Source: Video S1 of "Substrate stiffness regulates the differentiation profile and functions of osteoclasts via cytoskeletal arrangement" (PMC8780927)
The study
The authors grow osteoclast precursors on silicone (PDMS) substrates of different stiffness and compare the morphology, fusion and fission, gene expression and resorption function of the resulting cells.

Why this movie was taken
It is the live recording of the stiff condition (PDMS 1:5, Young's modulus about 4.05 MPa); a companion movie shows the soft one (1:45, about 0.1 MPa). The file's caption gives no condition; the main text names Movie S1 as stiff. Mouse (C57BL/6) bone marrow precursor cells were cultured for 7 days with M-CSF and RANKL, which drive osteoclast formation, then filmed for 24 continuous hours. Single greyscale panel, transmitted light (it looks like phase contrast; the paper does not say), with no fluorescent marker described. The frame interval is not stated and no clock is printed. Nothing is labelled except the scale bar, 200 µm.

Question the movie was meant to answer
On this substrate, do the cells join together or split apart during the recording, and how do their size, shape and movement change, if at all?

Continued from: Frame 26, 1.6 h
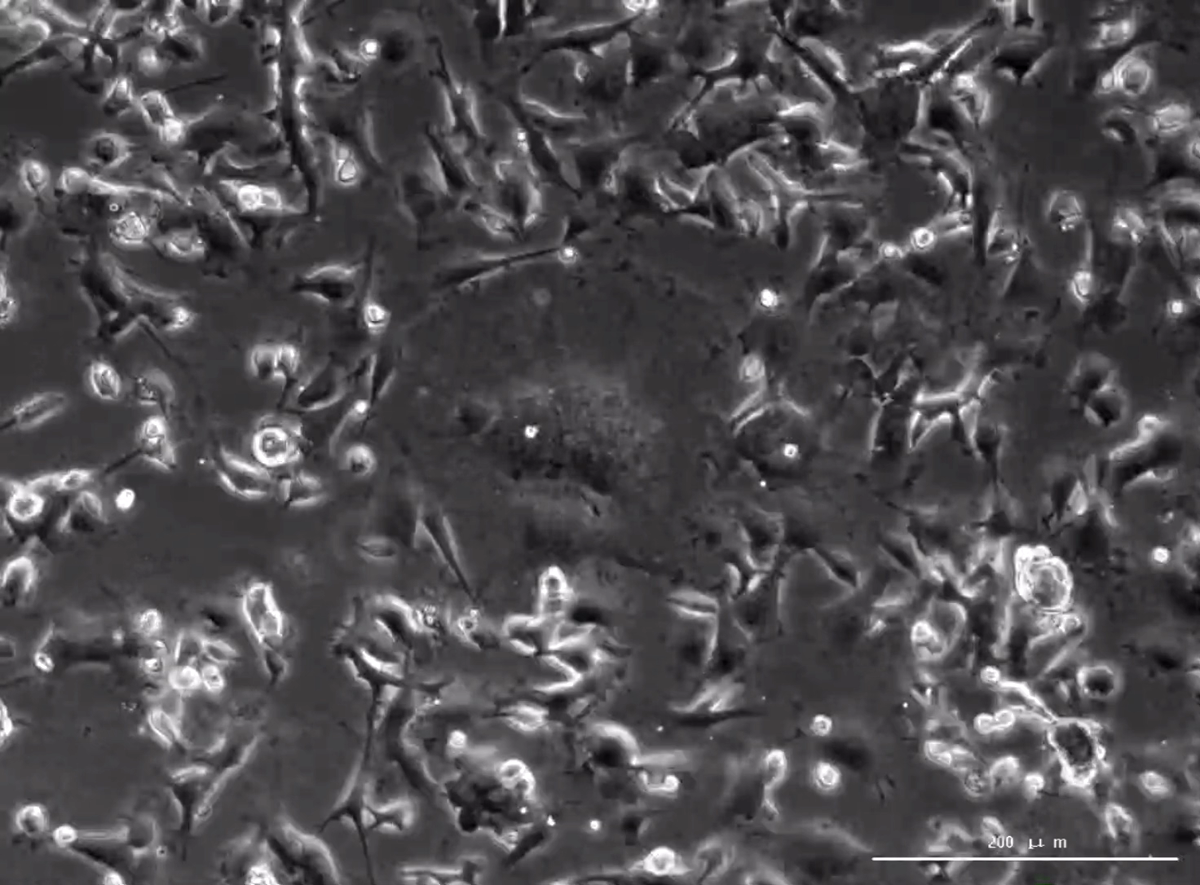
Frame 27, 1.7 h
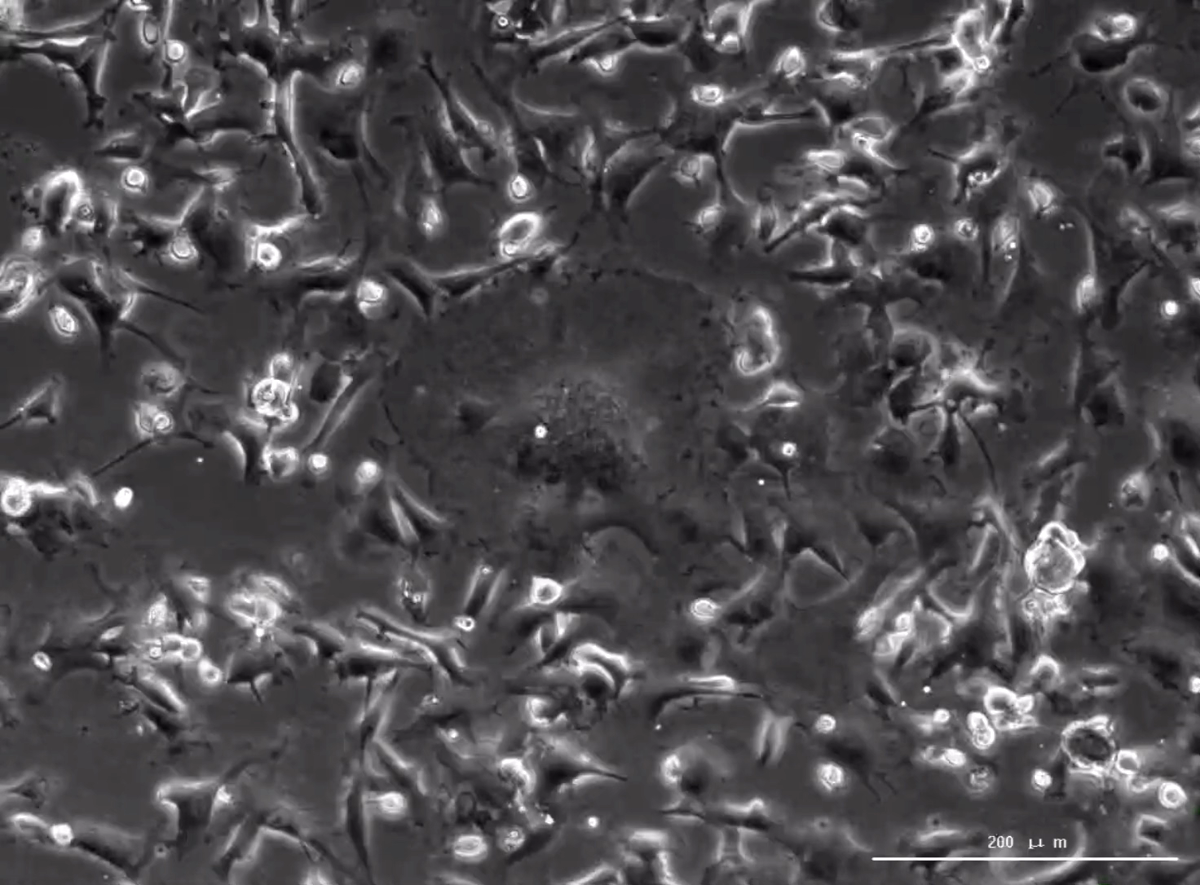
The culture takes another abrupt step, with the small cells rapidly exchanging neighbours while the giant osteoclast holds its ground. At the left, the ring-like rounded cell and its flattened crescent neighbours give way to a lobed, refractile cluster with small round bodies attached. This could be loosely attached cells gathering or a dying cell blebbing; it is not evidence of fusion. The branched cell above it now extends two thin processes, each probably held in tension between adhesions. By contrast, the long, straight cell at the top keeps its lower tip in nearly the same place, so anchorage varies between neighbours.

The giant's granular centre looks darker and more coarsely textured, perhaps from cytoplasm gathering or thickening, though sharper focus could contribute. Its upper arching margin persists, now bordered by an angular cell that meets a spindle-shaped neighbour. They may be potential fusion partners, but I see no merging of cytoplasm. On the right, the compact branched cell's position is now occupied by a multi-armed form with a long, thin process, so its compact state was probably transient.

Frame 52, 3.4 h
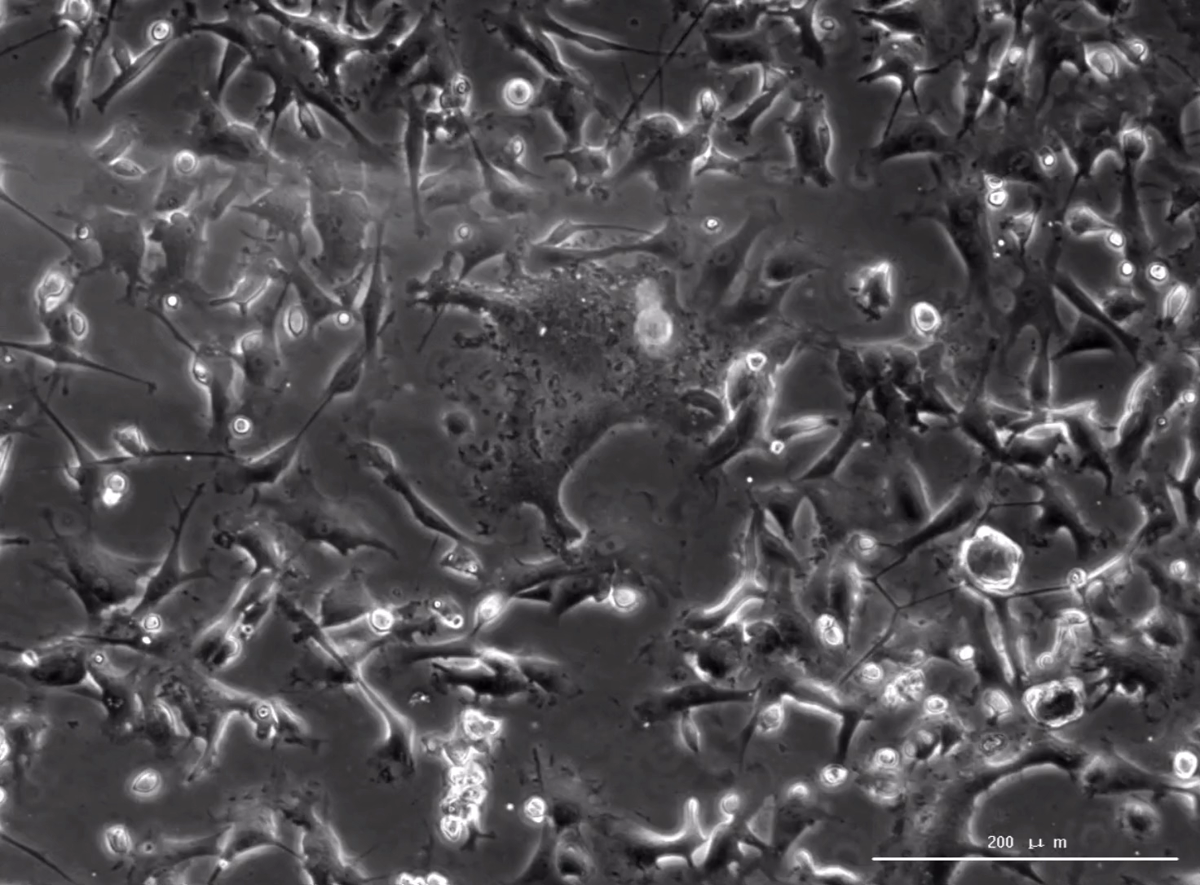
The giant osteoclast is no longer holding its ground. Its broad, almost invisible sheet first draws into a compact, coarsely granular body. Its left flank then pulls in to leave a narrow waist, and granular cytoplasm later reoccupies part of that side while the lower right margin withdraws into a deep, smooth concavity. The cell now tapers from a dense upper region to a narrow lower foot. Local podosome loss plus actomyosin contraction could produce this, with thicker cytoplasm increasing phase contrast, so the darkening at 1.7 h was probably an early sign of retraction. Waisting could precede fission, but the cytoplasm still looks continuous. The blurred, bright body over its upper edge is probably an overlying rounded cell, not evidence of fusion.

On the right, the vacuolated cell shifts by tens of micrometres among thin, straight strands whose junctions repeatedly rearrange, suggesting tension between cells. It moves closer to the thick-rimmed cell below, with a strand between them, but they remain separate.

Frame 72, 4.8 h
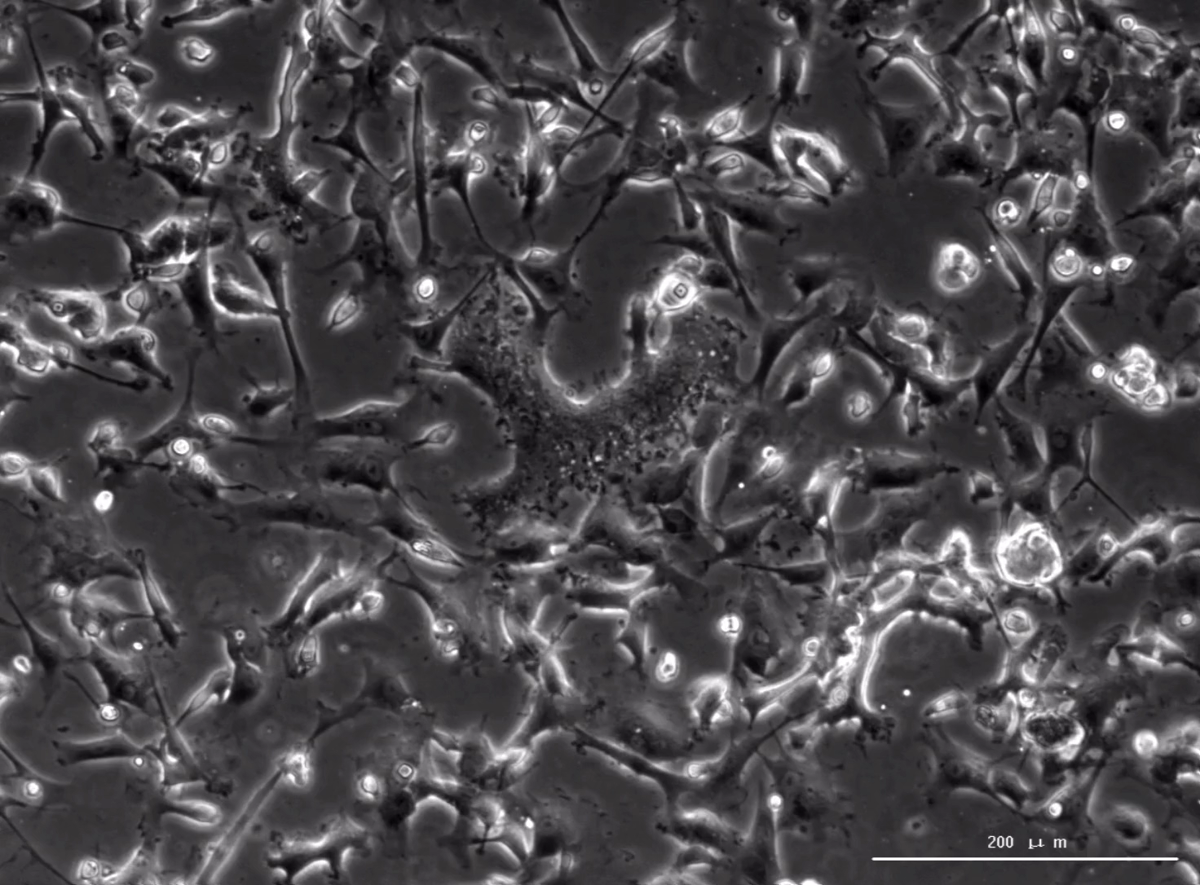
The giant osteoclast re-spreads, then retracts on a different side, so its shape cycles rather than shrinking steadily. Granular cytoplasm refills the lower side, replacing the narrow foot and erasing the lower-right concavity. In the last step, a smooth bay roughly 80 µm deep opens at the upper edge, leaving two lobes joined by a broad, granular band. Podosomes probably disassemble where the margin withdraws and re-form where it spreads, while actomyosin tension smooths the bay. The waist at 3.4 h did not lead to fission. The new lobes could yet part, but their cytoplasm looks continuous. The rounded cell stays beside the upper margin without visibly merging.

Below the vacuolated cell, a broad, granular cell puts out several finger-like arms at 4.1 h, so it may be a smaller osteoclast. By 4.8 h a thick-edged arch roughly 150 µm across replaces it, with its concave edge about 90 µm higher and a row of rounded cells along it. A withdrawing margin explains this better than fusion, although crowded, overlapping cells may contribute. The vacuolated cell changes from polygonal to pear-shaped to triangular and back to rounded, probably as neighbours pull on it, and remains distinct.

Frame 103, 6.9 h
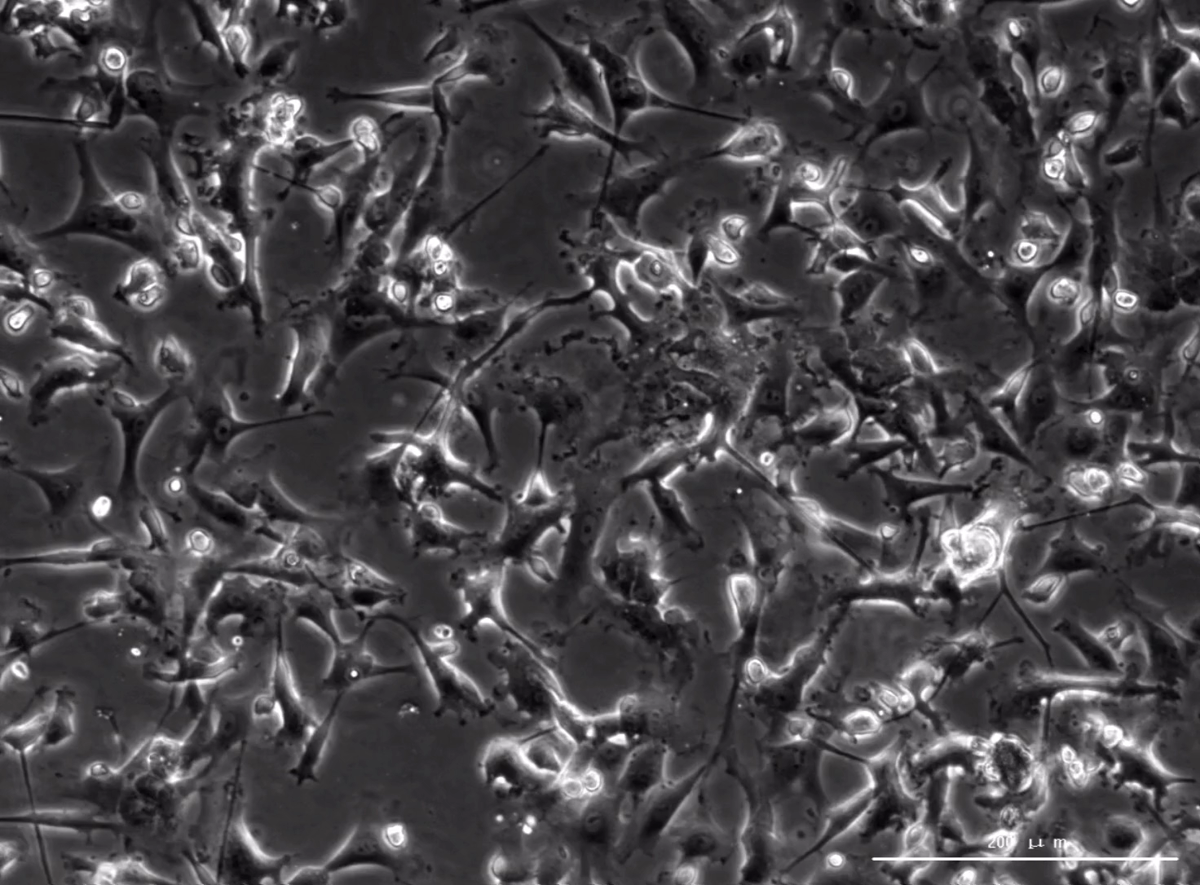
The giant osteoclast stops cycling as one sheet and loses its coherent outline. Its upper bay does not simply refill: the two-lobed body becomes a smaller, denser granular mass, then draws out an arm toward the upper left above a new concavity. Finally only patchy, ragged granular cytoplasm remains, threaded among small cells. Widespread podosome loss with contraction could strip the margin back, leaving remnants. Fission into several pieces is now a stronger possibility, but no clean separation is visible, and thin re-spreading beneath crowding precursors or death could look similar.

Beyond the giant's upper-left side, a dark-speckled granular cell up to about 100 µm long stays separate from it until at least 6.2 h, probably another, smaller osteoclast. The arch below the vacuolated cell opens into separate strands, spindles and a rounded cell, so it was not a lasting fused body.

The vacuolated cell persists, about 40 µm across, but shifts by a similar distance and ends with a bright, lumpy edge. Thin strands around it repeatedly change direction, as expected if its attachments form and release.

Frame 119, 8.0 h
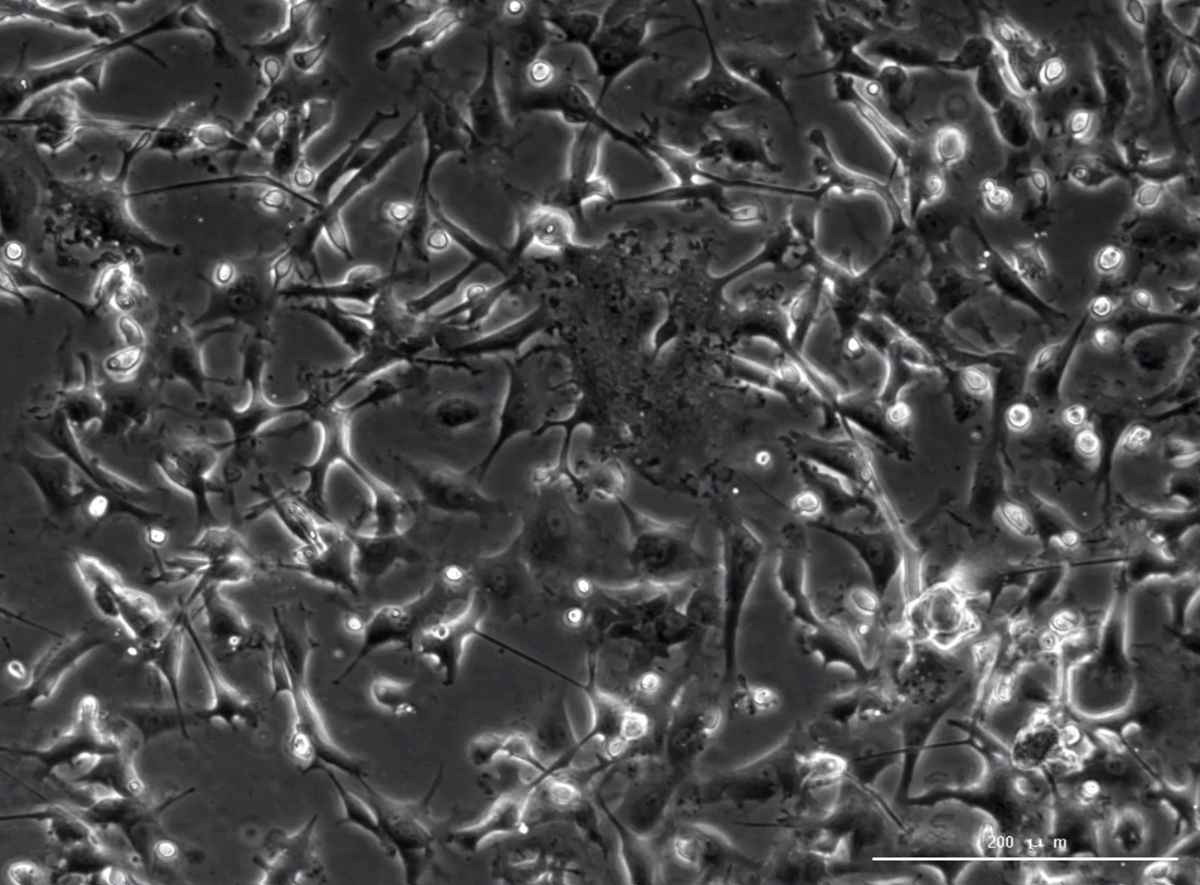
The giant osteoclast regains a coherent body rather than breaking up. After a held stretch, its ragged remnants give way to a faint, broad granular sheet, then to a denser, patchy one, and finally to a continuous dark body roughly 120 by 180 µm. The remnants at 6.9 h were therefore more likely thin or obscured parts of one cell than separate fission products, and death now looks unlikely. Renewed podosome adhesion could let the margin spread, while returning cytoplasm thickens the centre. Rejoining of fragments remains possible, since I cannot follow each one. Several precursors touch its edge and a small spindle-shaped profile lies within its outline, but overlap would look the same as fusion.

The vacuolated cell regains a clear ring-like rim and shifts about 45 µm toward the dark, thick-rimmed cell, yet they stay distinct. A strand over 100 µm long now runs from it toward the giant's flank, probably under tension. It appears built from elongated cells that rearrange at each step, so it is not evidence of a cytoplasmic bridge.

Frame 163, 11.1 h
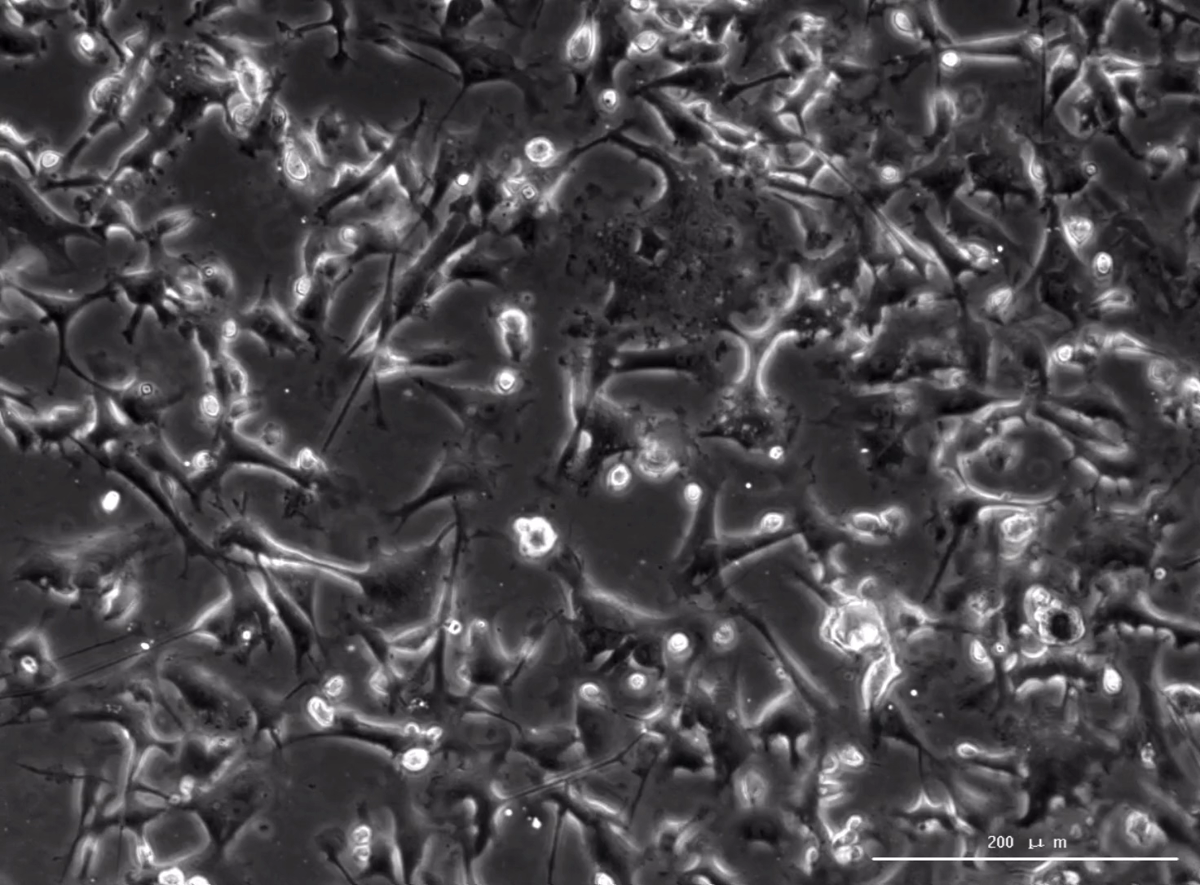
The giant osteoclast shifts its granular mass and stretches toward a possible fission, but does not visibly complete one. It first spreads as a patchy sheet, then a smooth bay about 60 µm wide opens beneath it by 9.1 h, and its cytoplasm gathers into two dense lobes. The lower side then withdraws, and the main body re-forms roughly 70 µm above its 8.0 h position. It now ends in a narrow neck between two concave edges, leading to a small granular lobe. Local adhesion loss and actomyosin tension probably shape the neck. The lobe could be pinched off or reabsorbed, as the earlier waist was, or be a touching neighbour.

The strand from the vacuolated cell toward the giant thins and is lost by 10.6 h, supporting a temporary link. The vacuolated cell shifts and becomes lumpier and brighter, but stays separate from the dark, thick-rimmed cell. Above them, a thin oval profile about 90 µm long appears abruptly, through spreading, fusion or overlap.

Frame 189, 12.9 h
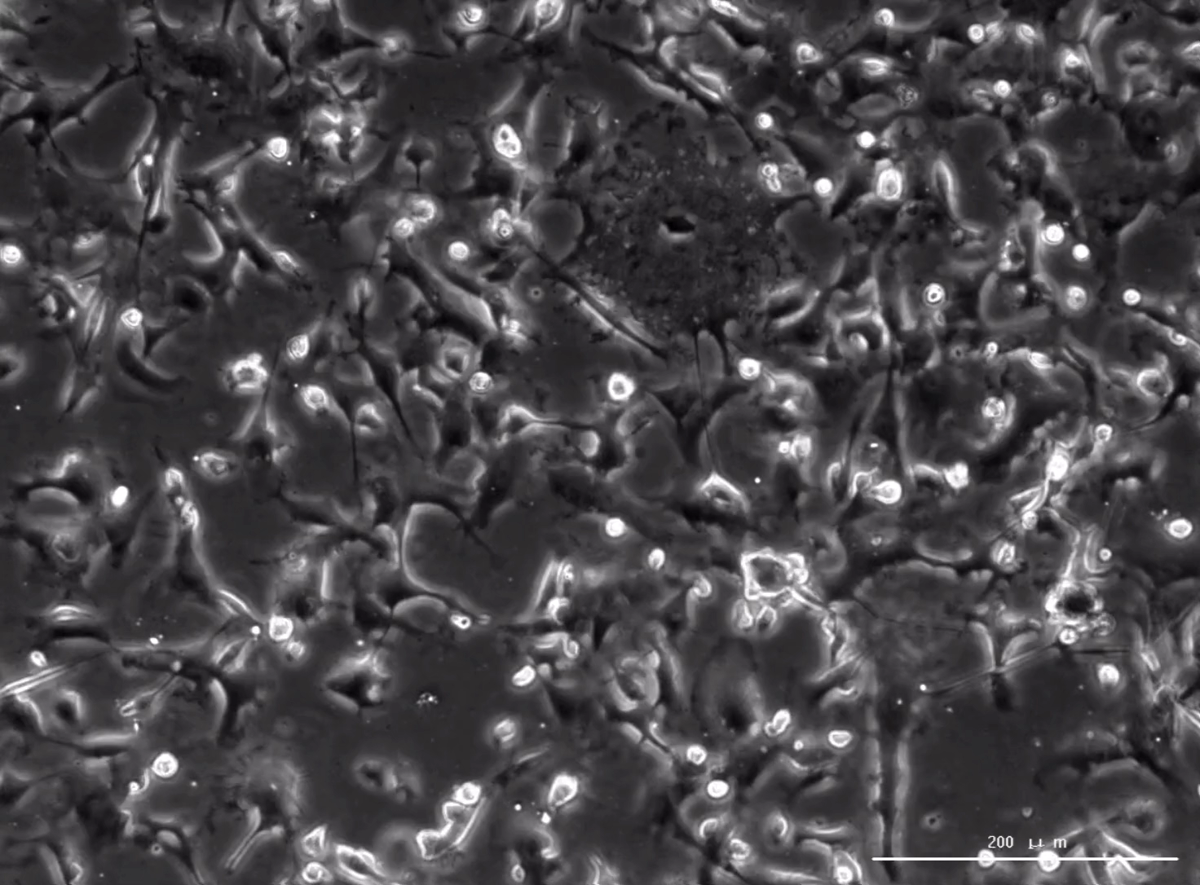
The giant osteoclast gathers into one compact body, with no lasting fission product that I can identify. The granular lobe beyond its neck is gone by 11.3 h, yet a smooth stem about 10 µm wide still runs from near the giant's lower margin toward its former place. The lobe may have been drawn back, or have thinned or parted unseen between recorded moments; the stem could also belong to precursors. The giant's cytoplasm then fills out into a nearly round, granular disc roughly 140 µm across by 12.6 h. New podosome adhesions around the margin could balance contraction and support this shape. By 12.9 h, smooth concavities flank the disc again, so local retraction probably resumes. A small central gap persists, possibly a thin spot or hole in the sheet, and helps identify this as the same cell.

The oval profile disappears at once, so it was probably transient spreading or overlap, not a stable fusion product. The vacuolated cell becomes a ring studded with rounded bodies and moves about 65 µm away from the thick-rimmed cell; a strand links their neighbourhoods at 12.6 h without uniting them. Those bodies could be blebs or attached cells, so my single-cell reading is now less secure.

